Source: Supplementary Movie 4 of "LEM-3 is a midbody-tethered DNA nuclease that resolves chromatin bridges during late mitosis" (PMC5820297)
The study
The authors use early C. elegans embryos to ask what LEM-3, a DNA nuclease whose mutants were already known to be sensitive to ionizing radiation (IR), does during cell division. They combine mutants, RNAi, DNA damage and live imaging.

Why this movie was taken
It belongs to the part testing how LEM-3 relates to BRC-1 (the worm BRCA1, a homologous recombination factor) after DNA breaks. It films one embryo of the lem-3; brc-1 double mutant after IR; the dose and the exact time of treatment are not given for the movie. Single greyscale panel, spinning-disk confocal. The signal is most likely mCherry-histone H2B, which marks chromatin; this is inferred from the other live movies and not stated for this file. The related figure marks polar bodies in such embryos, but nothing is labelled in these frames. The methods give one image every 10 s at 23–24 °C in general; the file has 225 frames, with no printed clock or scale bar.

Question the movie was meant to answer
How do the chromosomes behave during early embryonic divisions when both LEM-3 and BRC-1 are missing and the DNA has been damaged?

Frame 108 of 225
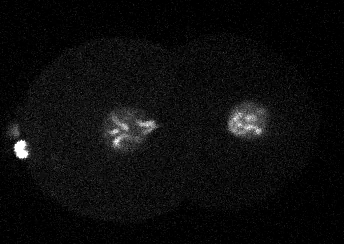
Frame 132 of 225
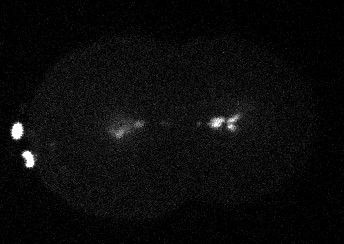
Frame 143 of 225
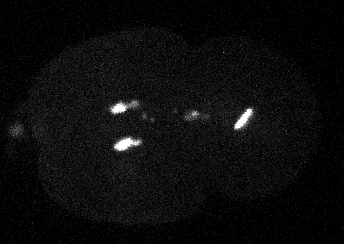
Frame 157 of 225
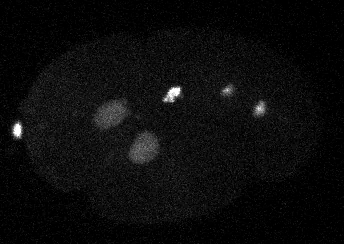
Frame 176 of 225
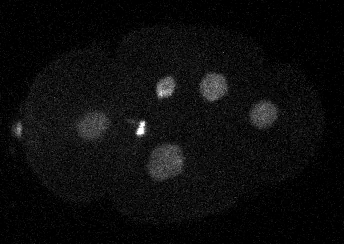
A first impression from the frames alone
Spindle orientation may decide which end of the tether missegregates. Seen: AB's chromatin next to P1 stays in its plate and only trails as a tail in anaphase. P1's chromatin next to AB never joins the plate and is left at the boundary. Known: AB's spindle lies across the embryo axis and P1's lies roughly along it. Inference: a tether along the AB-P1 axis lies within AB's plate plane, so its chromosome can still biorient. The same tether pulls along P1's spindle axis, toward the anterior pole, and holds chromosomes off the plate. One link would then give unequal damage: nearly whole nuclei in ABa and ABp, an extra nucleus in EMS, and a probable deficit in P2. The notes describe both outcomes but not this geometric cause.

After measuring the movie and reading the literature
DNA-linked sister cells: one leaves chromosomes behind
In two of two usable films of worm embryos whose first two cells stayed linked by DNA, the rear cell left a chromosome mass behind while the front cell kept its linked chromosomes in line, but whether the direction of division causes this is untested.

Cause first: no test here separates spindle direction from timing or cell identity. That needs turned spindles, a cut tether and labelled microtubules, and none can be done with these files.

What is seen is an unequal outcome. In this irradiated lem-3; brc-1 embryo, beads of chromatin lie between AB and P1 as both enter mitosis (z 17-26 above control strips, frames 129-137). A continuous thread is inferred, since no P0 bridge can be followed after about frame 33. AB gathers its pointed chromatin into one plate and its two sets part with similar signal (57,021 and 56,903), trailing tails toward P1 and leaving beads worth up to 3% of a set. P1 does not gather its AB-facing lump. The lump stays near x 216 until frame 135, slides to x 185 by frame 147, and ends as a nucleus beside EMS. It is roughly 27-34% of P1's signal, with a saturated plate making this uncertain. EMS and P2 sets are similar, so a deficit special to P2 is not supported.

In projection, AB divides at 85-87 degrees to the embryo axis and P1 at 16-35, with the link at 3-12. This fits the proposed geometry in one embryo.

One of five other movies could be used. In Movie 10 (capg-1 RNAi, altered LEM-3) P1 again leaves a mass on the AB side, so the P1 failure is 2 of 2. But that movie also speaks against the cause: AB's sets lie at about 37 degrees rather than transverse and separate poorly, and no link to AB is visible from about frame 124 although the mass stays off the plate. A fully clean AB is therefore 0 of 2. Condensin depletion makes both points hard to weigh.

Timing explains the main movie about equally well: P1 loses its envelope at frames 128-132, AB starts anaphase at about 134, and the lump slides from about 135. It too is imperfect, because the lump was already on the AB side at frame 128. Unequal entanglement and poor attachment in P1 also remain.

The paper marks the bridges and micronuclei (Fig. 3g) and shows a normal control (Supp. Fig. 2b), but I found no comparison of the two cells. The nearest opened work (PMC7347108) already shows bridge chromosomes missegregating at the next mitosis. What is left as new is the AB/P1 difference, in two embryos, and an untested geometric idea that I put at about 30%.

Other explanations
1. Timing, 30%. AB's anaphase (from about frame 134) follows just after P1's envelope loss (frames 128-132), so AB's division may pull P1 chromosomes before they attach. For: the slide starts at about frame 135. Against: the lump was already at the AB-facing edge at frame 128, and the beads were moving left by frames 131-134, before the AB sets clearly parted. May combine with geometry.

2. Unequal content of the link, 20%. P1 inherited more entangled chromatin. For: large masses in both movies. Against: by eye AB's beak is at least as large in the main movie (frames 97-116); not measured.

3. P1 attachment failure or attachment to the anterior pole only, 15%. For: the Movie 10 mass persists without a visible link; human bridge chromosomes seem to have compromised centromeres (PMC7347108). Against: the lump appears to reach the cell boundary. The 'acentric' form is weak because worm chromosomes are holocentric (established knowledge).

4. Polar body or focus artefact, under 5%. The lump is followed from the P1 nucleus; polar bodies are separate objects. Focus jumps affect brightness, and could affect the size estimate.

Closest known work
- PMC7347108 (opened; nearest). Human cells: bridge chromosomes missegregate at the next mitosis; micronuclei in 52% of divisions with broken bridges (n=82) and 65% with unbroken ones (n=20). Same kind of event; the passages read suggest compromised centromeres and do not mention spindle angle. Left as new: the AB/P1 difference (2 of 2 movies) and the untested geometric idea.
- PMC5820297 (source, opened). Marks bridges and micronuclei in this embryo; no comparison of the two cells found.
- PMC4718638 (opened, passages). Bridges keep kinetochore attachment, rarely break in anaphase, and can pull kinetochores away from daughter nuclei; not about the next spindle.
- PMC11975286 (opened, passages). LEM-3 domains; scores persistent bridges at two cells; no AB/P1 asymmetry in the passages returned.
- PMC10131833, PMC8160109, PMC6505630, PMC6051344 (not opened, abstracts only). Bridge processing and micronuclear chromosomes.

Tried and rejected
- No identical consecutive frames (minimum difference 7.65).
- P0 bridge: not separable from cytoplasm after about frame 33, so the tether is inferred from later beaks and beads.
- ABa/ABp tails as a second test: the movie stops before their metaphase.
- Furrow notches as a membrane marker: usable only at about frames 136-144.
- Chromatin budget: defeated by saturation and focus; P1 total falls short of AB total.
- Movies that could not test the point: Movie 5 (bridge resolved, ends before P1 mitosis); Movie 6 (cytokinesis fails); Movie 7 (nuclei in one undivided cell); Movie 3 (bridge persists, but ends with P1 only entering mitosis and AB's outcome unclear).
- Correction: an earlier draft misnamed two of these movies, overcounted tether z values, and gave geometry a higher probability before Movie 10's AB angle was considered.

